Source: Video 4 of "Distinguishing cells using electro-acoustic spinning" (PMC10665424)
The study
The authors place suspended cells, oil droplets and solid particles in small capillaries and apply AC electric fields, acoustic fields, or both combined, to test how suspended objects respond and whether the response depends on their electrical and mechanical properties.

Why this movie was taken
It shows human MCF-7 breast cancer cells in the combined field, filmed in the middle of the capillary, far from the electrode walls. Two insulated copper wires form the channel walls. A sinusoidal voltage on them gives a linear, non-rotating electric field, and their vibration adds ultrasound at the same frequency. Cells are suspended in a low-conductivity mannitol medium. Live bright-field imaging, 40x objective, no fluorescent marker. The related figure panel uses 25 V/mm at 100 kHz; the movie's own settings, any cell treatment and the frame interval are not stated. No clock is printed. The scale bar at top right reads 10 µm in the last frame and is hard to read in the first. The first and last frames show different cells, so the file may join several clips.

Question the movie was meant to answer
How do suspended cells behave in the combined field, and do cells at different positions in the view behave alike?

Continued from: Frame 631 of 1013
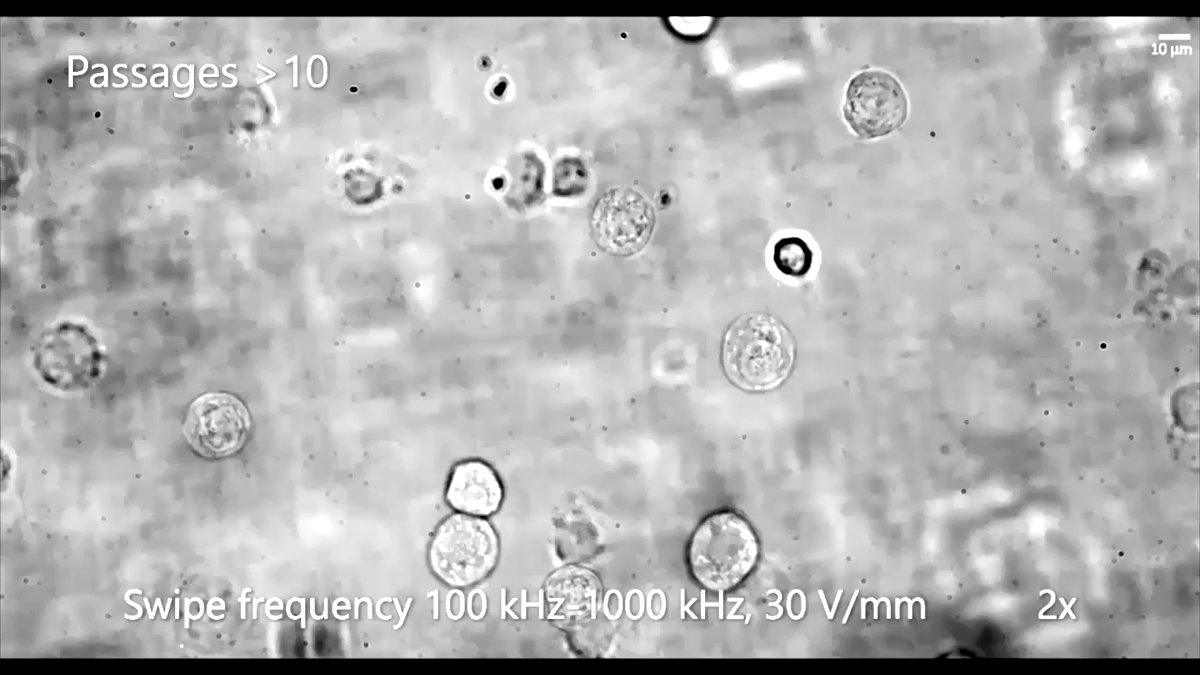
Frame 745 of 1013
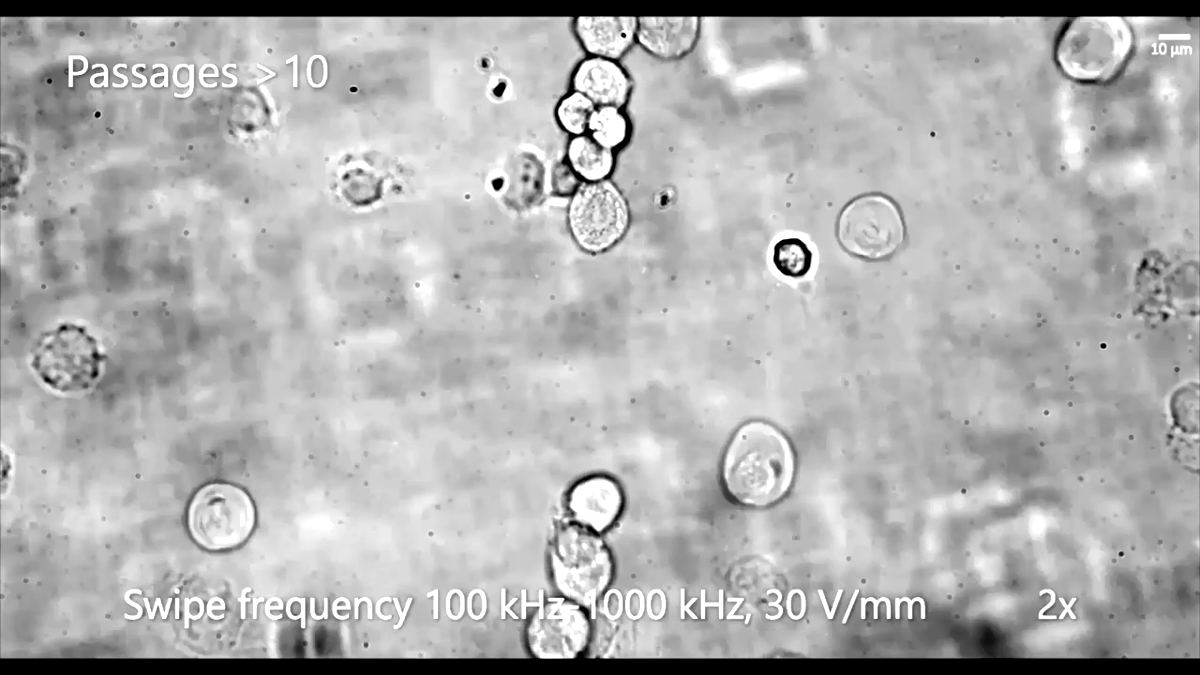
The MCF-7 cells are now assembling into chains, and joining one stops a cell's spin. A cluster of four smaller cells enters and speeds up as it nears the upper cell; that cell, still spinning clockwise, moves about 5 µm to meet it against the direction in which free cells drift. After contact near frame 665 its spin falls to zero. Further cells reach the cluster's far end late on. Below, the earlier pair gains a third cell. Mutual approach, acceleration near contact and a shared, roughly upright axis fit dipole attraction between polarised cells, known as pearl-chaining, although acoustic interaction or flow may help and the field axis is not shown.

The free cells still spin, at about 14–16° per frame in the left and right-hand cells and 8–10° in the large one, so the torque persists. The large cell's long axis stays near upright while its interior goes round, and the upper chain's end cell lengthens along the chain. Both suggest stretching along the field. The lone cell, also long along that axis, hardly turns at first and leaves the view.

Free cells drift steadily 30–40 µm downward. The upper chain barely follows but slides about 11 µm sideways to a stationary blurred cell. Blurred cells and the dark-rimmed sphere remain fixed, supporting wall attachment.

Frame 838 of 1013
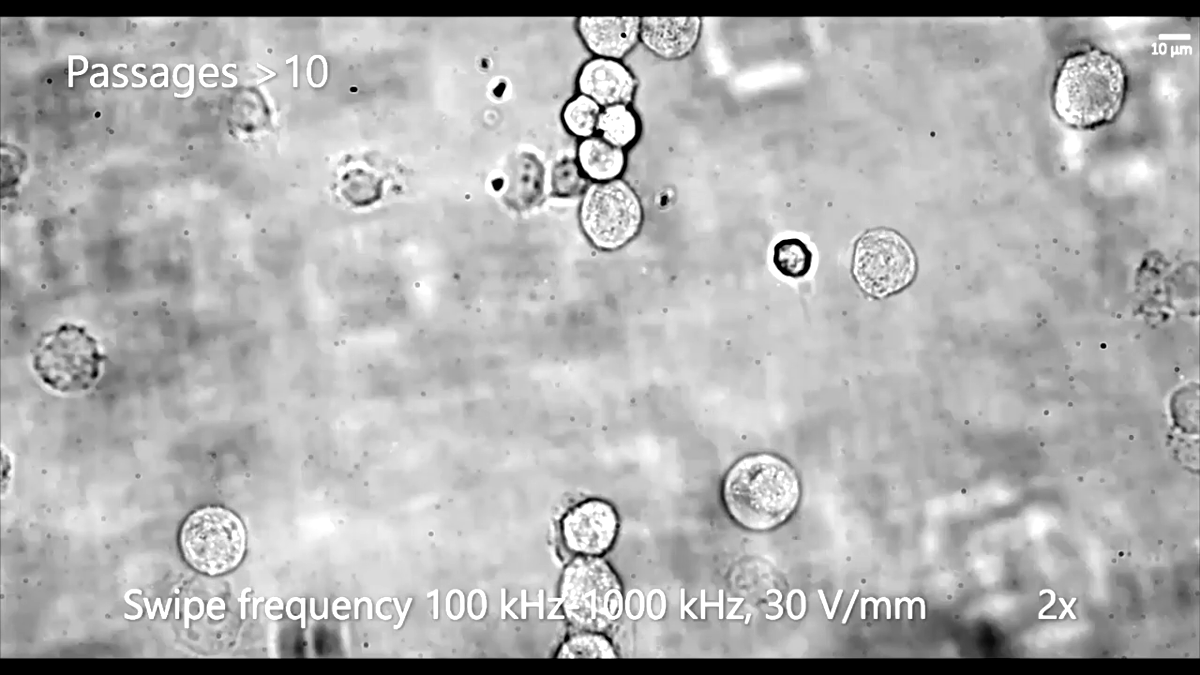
The drive on the MCF-7 suspension weakens abruptly. From about frame 751, three well-separated free cells slow together: clockwise spin falls from about 9–16° per frame to 4–7° within ten frames and to 1–3° later. Most of their 8–11 µm downward drift also comes early. Simultaneous loss of spin and flow across the view points to the applied field, probably the swept frequency leaving an effective band, rather than to changes in individual cells. Spin recovers slightly near frame 820, so some drive probably remains. The large cell still makes over half a turn in all.

As the cells slow, their smooth interiors become granular again. Fast spin smears granules into arcs, so this is mostly motion smear ending; the same cells looked granular when spinning slowly at the start of this clip. The right-hand cell's uneven outline also becomes visible, as its angular edge was then. Neither change requires membrane permeabilisation.

The large cell becomes nearly round, so any stretch along the chain axis has relaxed, although its tilt may also have changed. The lower chain travels with the free cells and straightens by about 15° counterclockwise, against the spin, which supports dipole alignment along a roughly upright field. The upper chain stays linked but shifts about 4–5 µm from the blurred cell, arguing against firm anchoring there.

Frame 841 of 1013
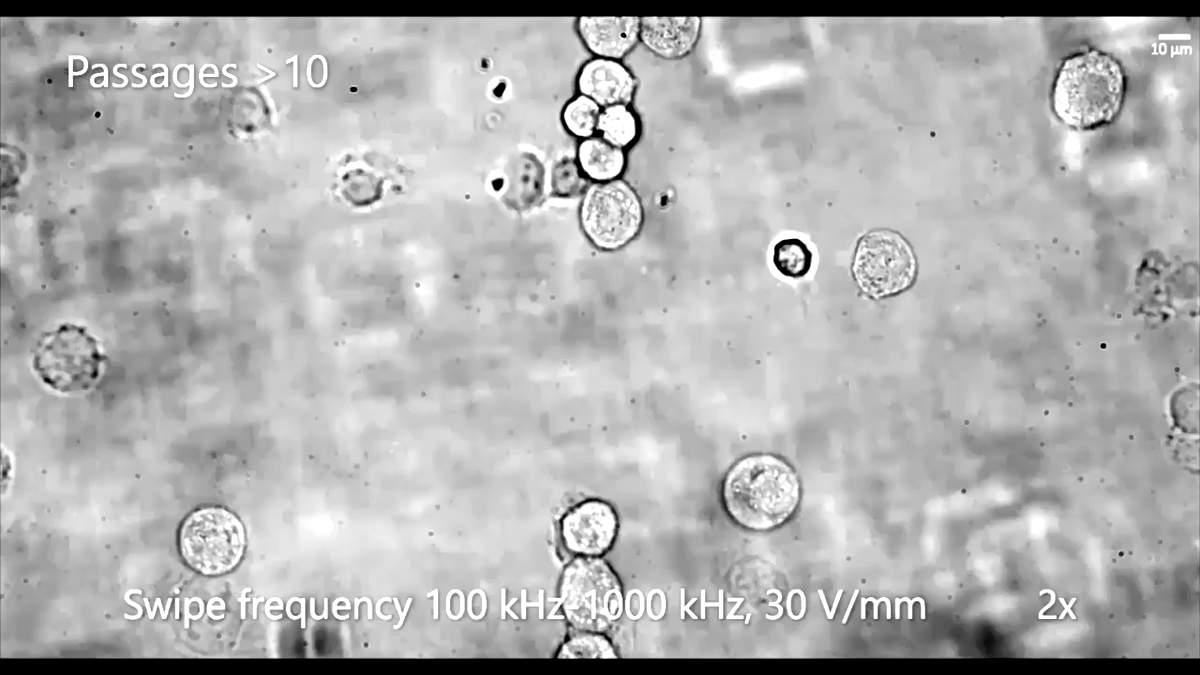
The MCF-7 suspension stays in its slow, chain-linked state, with almost no movement over these three frames. At their recent pace the free cells should turn clockwise by only about 3–5° here, and the large cell's dark inclusion edges toward the top by no more than that while its centre stays put. A weak torque therefore probably still balances viscous drag, though this step is too short for a reliable rate.

Neither chain visibly turns, gains or loses a cell. That fits dipole attraction holding the contacts, but a static interval cannot separate it from adhesion or acoustic attraction. The free cells have nearly stopped drifting, so net flow past them is weak and any remaining torque does not depend on their being carried along.

The right-hand cell keeps its granular interior and uneven lower edge without swelling or visibly releasing material. Such texture is expected once a cell turns too slowly to smear, so it is not by itself a sign of permeabilisation.

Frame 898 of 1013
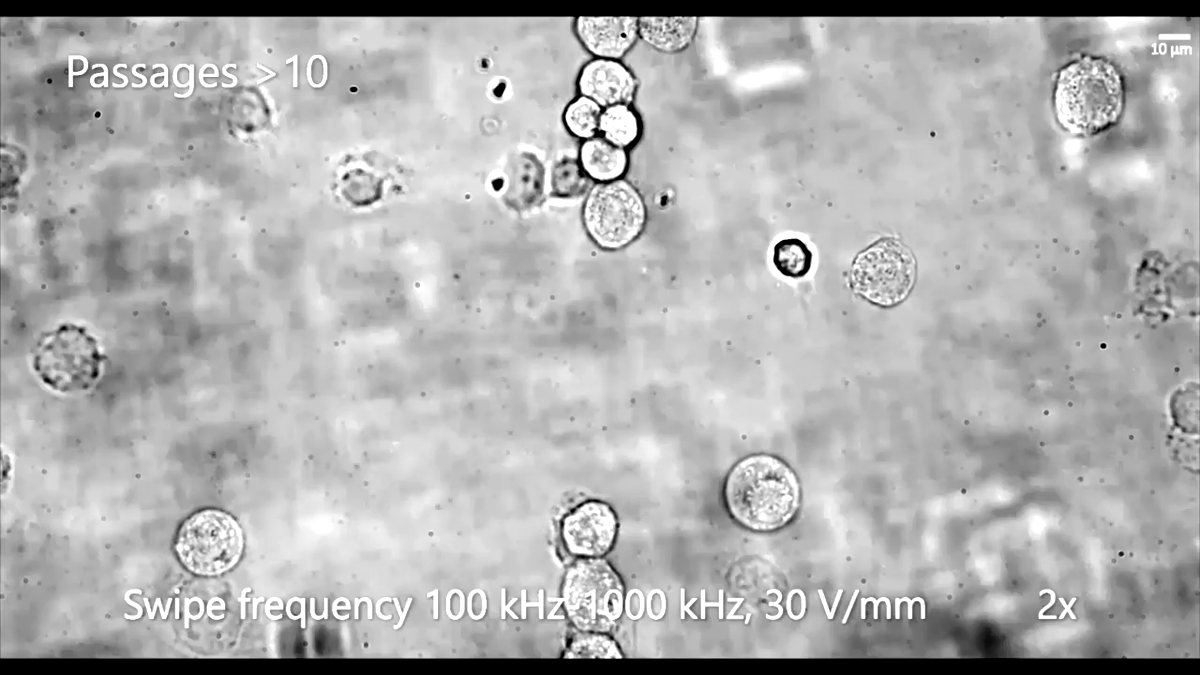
The MCF-7 cells are still being turned clockwise, and all three well-separated free cells take part. The lower-left cell turns most, about 70°, while the large cell and the irregular right-hand cell each turn about 45°. All of them slow gradually, and they stay nearly in place apart from a downward drift of about 3 µm in the right-hand cell. A weak torque therefore acts across the view. Size, surface drag, depth or membrane properties could explain the different rates.

The right-hand cell's uneven patch moves from the bottom to the left side, and a faint fringe swings from its left side over to the top with about the same rotation. Both are therefore carried by the cell, as protruding membrane, blebs or adhering debris would be. This favours a real irregular surface over a depth effect. It does not prove permeabilisation.

Both chains keep their contacts and upright order, with the upper chain's end cell moving only about a micron sideways. Alignment therefore still outweighs the torque that turns free cells.

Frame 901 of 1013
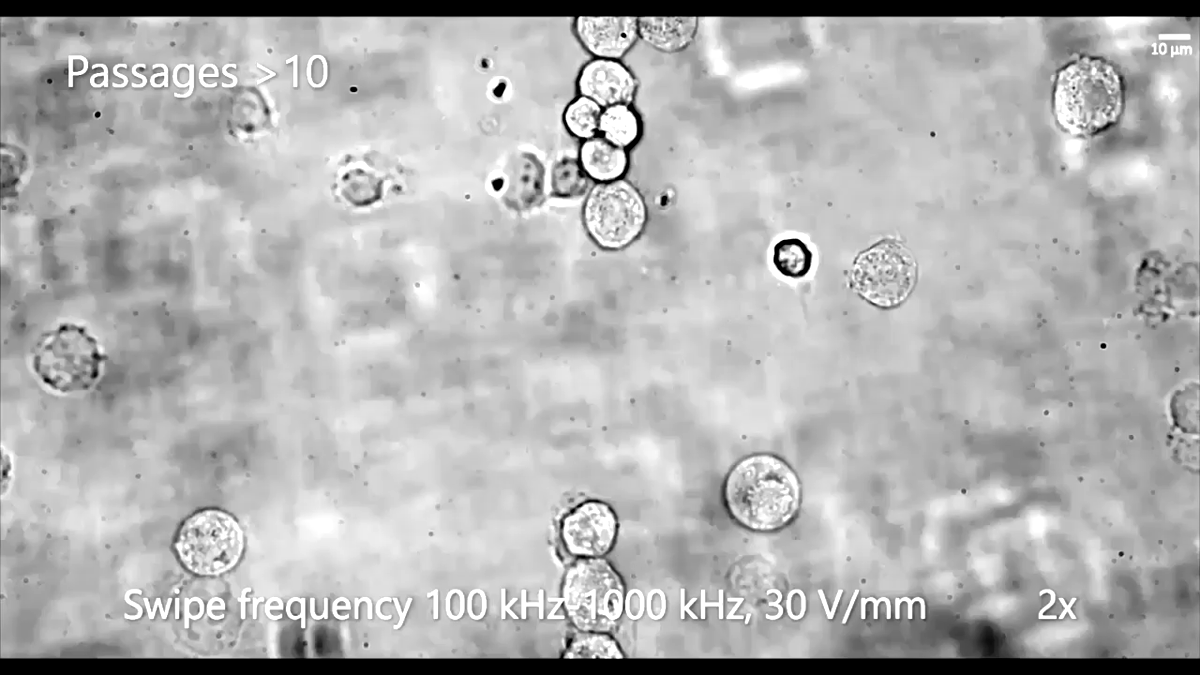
The MCF-7 suspension stays in the same slow, chain-linked state, with no clear rearrangement over these three frames. The right-hand free cell may turn clockwise by a few degrees and shift by less than half a micron: its upper fringe and left-edge patch keep nearly the same spacing, which fits both being carried with one slowly rotating cell. This step is close to the detection limit, so it adds no reliable rate. The large cell's inclusion shows no measurable turn, which fits its slower pace but cannot show that its torque has stopped.

Both chains keep their contacts and orientation, so attraction or adhesion still holds them against any local flow. The right-hand cell neither swells nor visibly releases material. Its persistent fringe still favours a blebbed surface or attached debris, while permeabilisation remains unproven.

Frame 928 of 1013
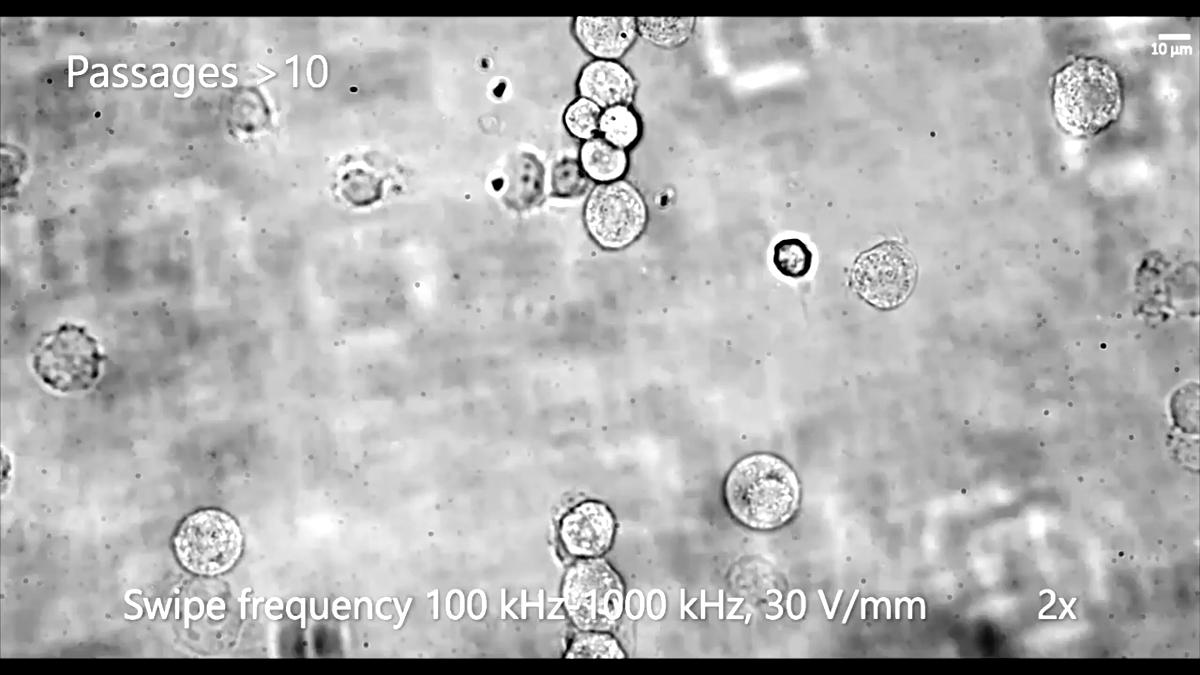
The MCF-7 suspension has become almost static, but its free cells have not all stopped together. The lower-left cell still turns about 10° clockwise, while the large cell and the irregular right-hand cell turn only about 3–5° and move by less than a micron. Between frames 841 and 898 the same cells turned about 70°, 45° and 45°. Because viscosity stops a cell at once, this slowing probably means the drive has faded further, perhaps as the swept frequency moved away from an acoustic resonance. A change in membrane polarisation is also possible. The lower-left cell may sit where forcing is stronger or drag is lower.

Both chains stay linked, with at most about a micron of sideways movement at the lower chain's top cell. Their persistence is weak evidence for continuing dipole attraction: cells this large diffuse very slowly, so without flow they could remain side by side even with little or no field. No cell visibly swells or releases material, so permeabilisation is still unproven.

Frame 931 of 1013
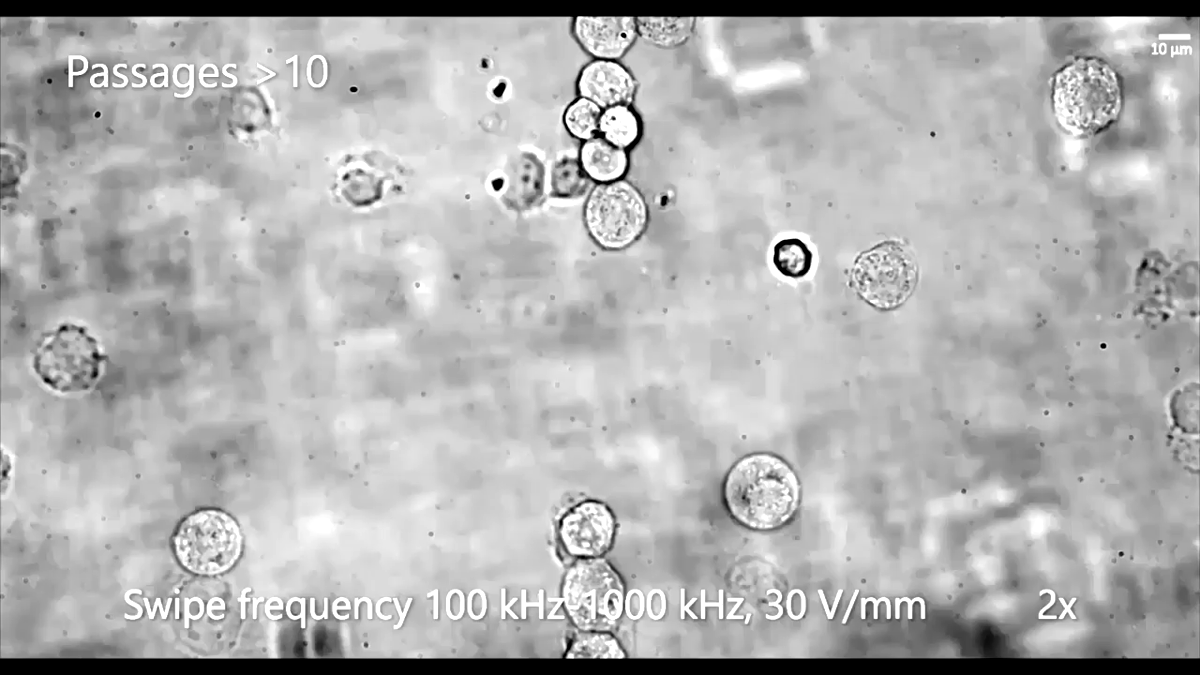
The MCF-7 suspension did not visibly change over these three frames. The right-hand free cell keeps its centre, upper fringe and left-edge patch in place, and the large cell's inclusion stays at the same angle. Slight differences in their granules are no larger than compression flicker, so they do not show turning or cytoplasmic movement. Any remaining torque is too weak to detect over this step, which fits the fading drive suggested in the last note but cannot show whether the field is off or the sweep has reached an ineffective frequency.

Both chains keep every contact and their upright order. With the surrounding free cells also still, little flow is testing those contacts, so dipole attraction, adhesion and simple lack of disturbance remain equally possible. The right-hand cell's irregular surface persists without swelling or visible release of material, leaving permeabilisation unproven.

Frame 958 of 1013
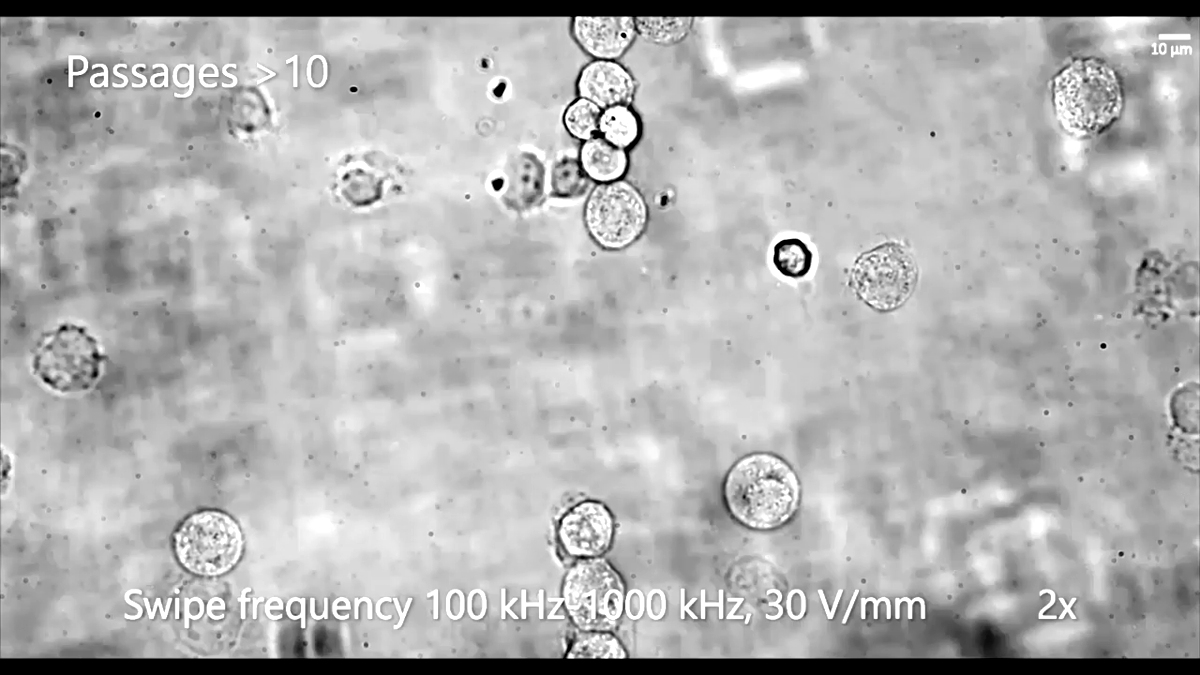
The MCF-7 suspension stays almost motionless, except that the lower-left cell keeps creeping clockwise by about 8°. The large cell's off-centre inclusion keeps its angle, and the right-hand free cell shifts by less than a micron and turns by no more than 2–3°, with its irregular edge in place. One cell turning steadily in a single sense suggests that a weak torque or local flow survives at its position. The drive has therefore faded rather than clearly ended, although slow residual flow could do the same without a field.

The upper chain also keeps its packing, with two small cells side by side rather than in single file. Dipoles aligned along the chain should repel side by side and attract end to end, so contacts with the cells above and below, adhesion or acoustic attraction may hold this pair, or nothing may be disturbing it. The chain's end cell stays slightly oval, about a tenth longer than wide, from residual field stretch or its own shape. No cell visibly swells or releases material.

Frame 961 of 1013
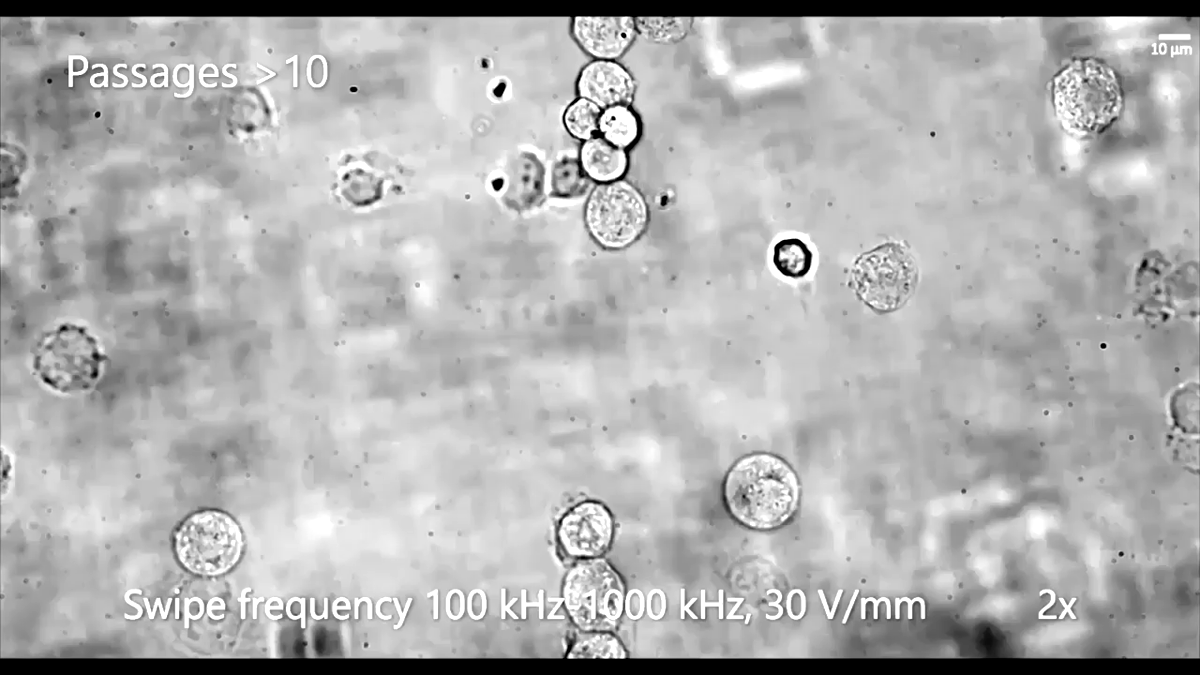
The MCF-7 suspension did not visibly change over these three frames. The smooth, round free cell at the lower left keeps its centre and its bright and dark granules in the same arrangement, so it shows no measurable turn. The large cell's inclusion and the right-hand cell's irregular edge also hold their angles. Slight sharpening of granules across several cells comes with a similar change in the background, so it is probably compression rather than cytoplasmic movement.

Stillness in three well-separated free cells suggests that torque and streaming are weak across the view, not just around one unusual cell, although slow turning could escape so short a step. Both chains keep their contacts, but with so little flow to disturb them this cannot show whether dipole attraction is still acting. The right-hand cell neither swells nor visibly releases material, so permeabilisation remains unproven.

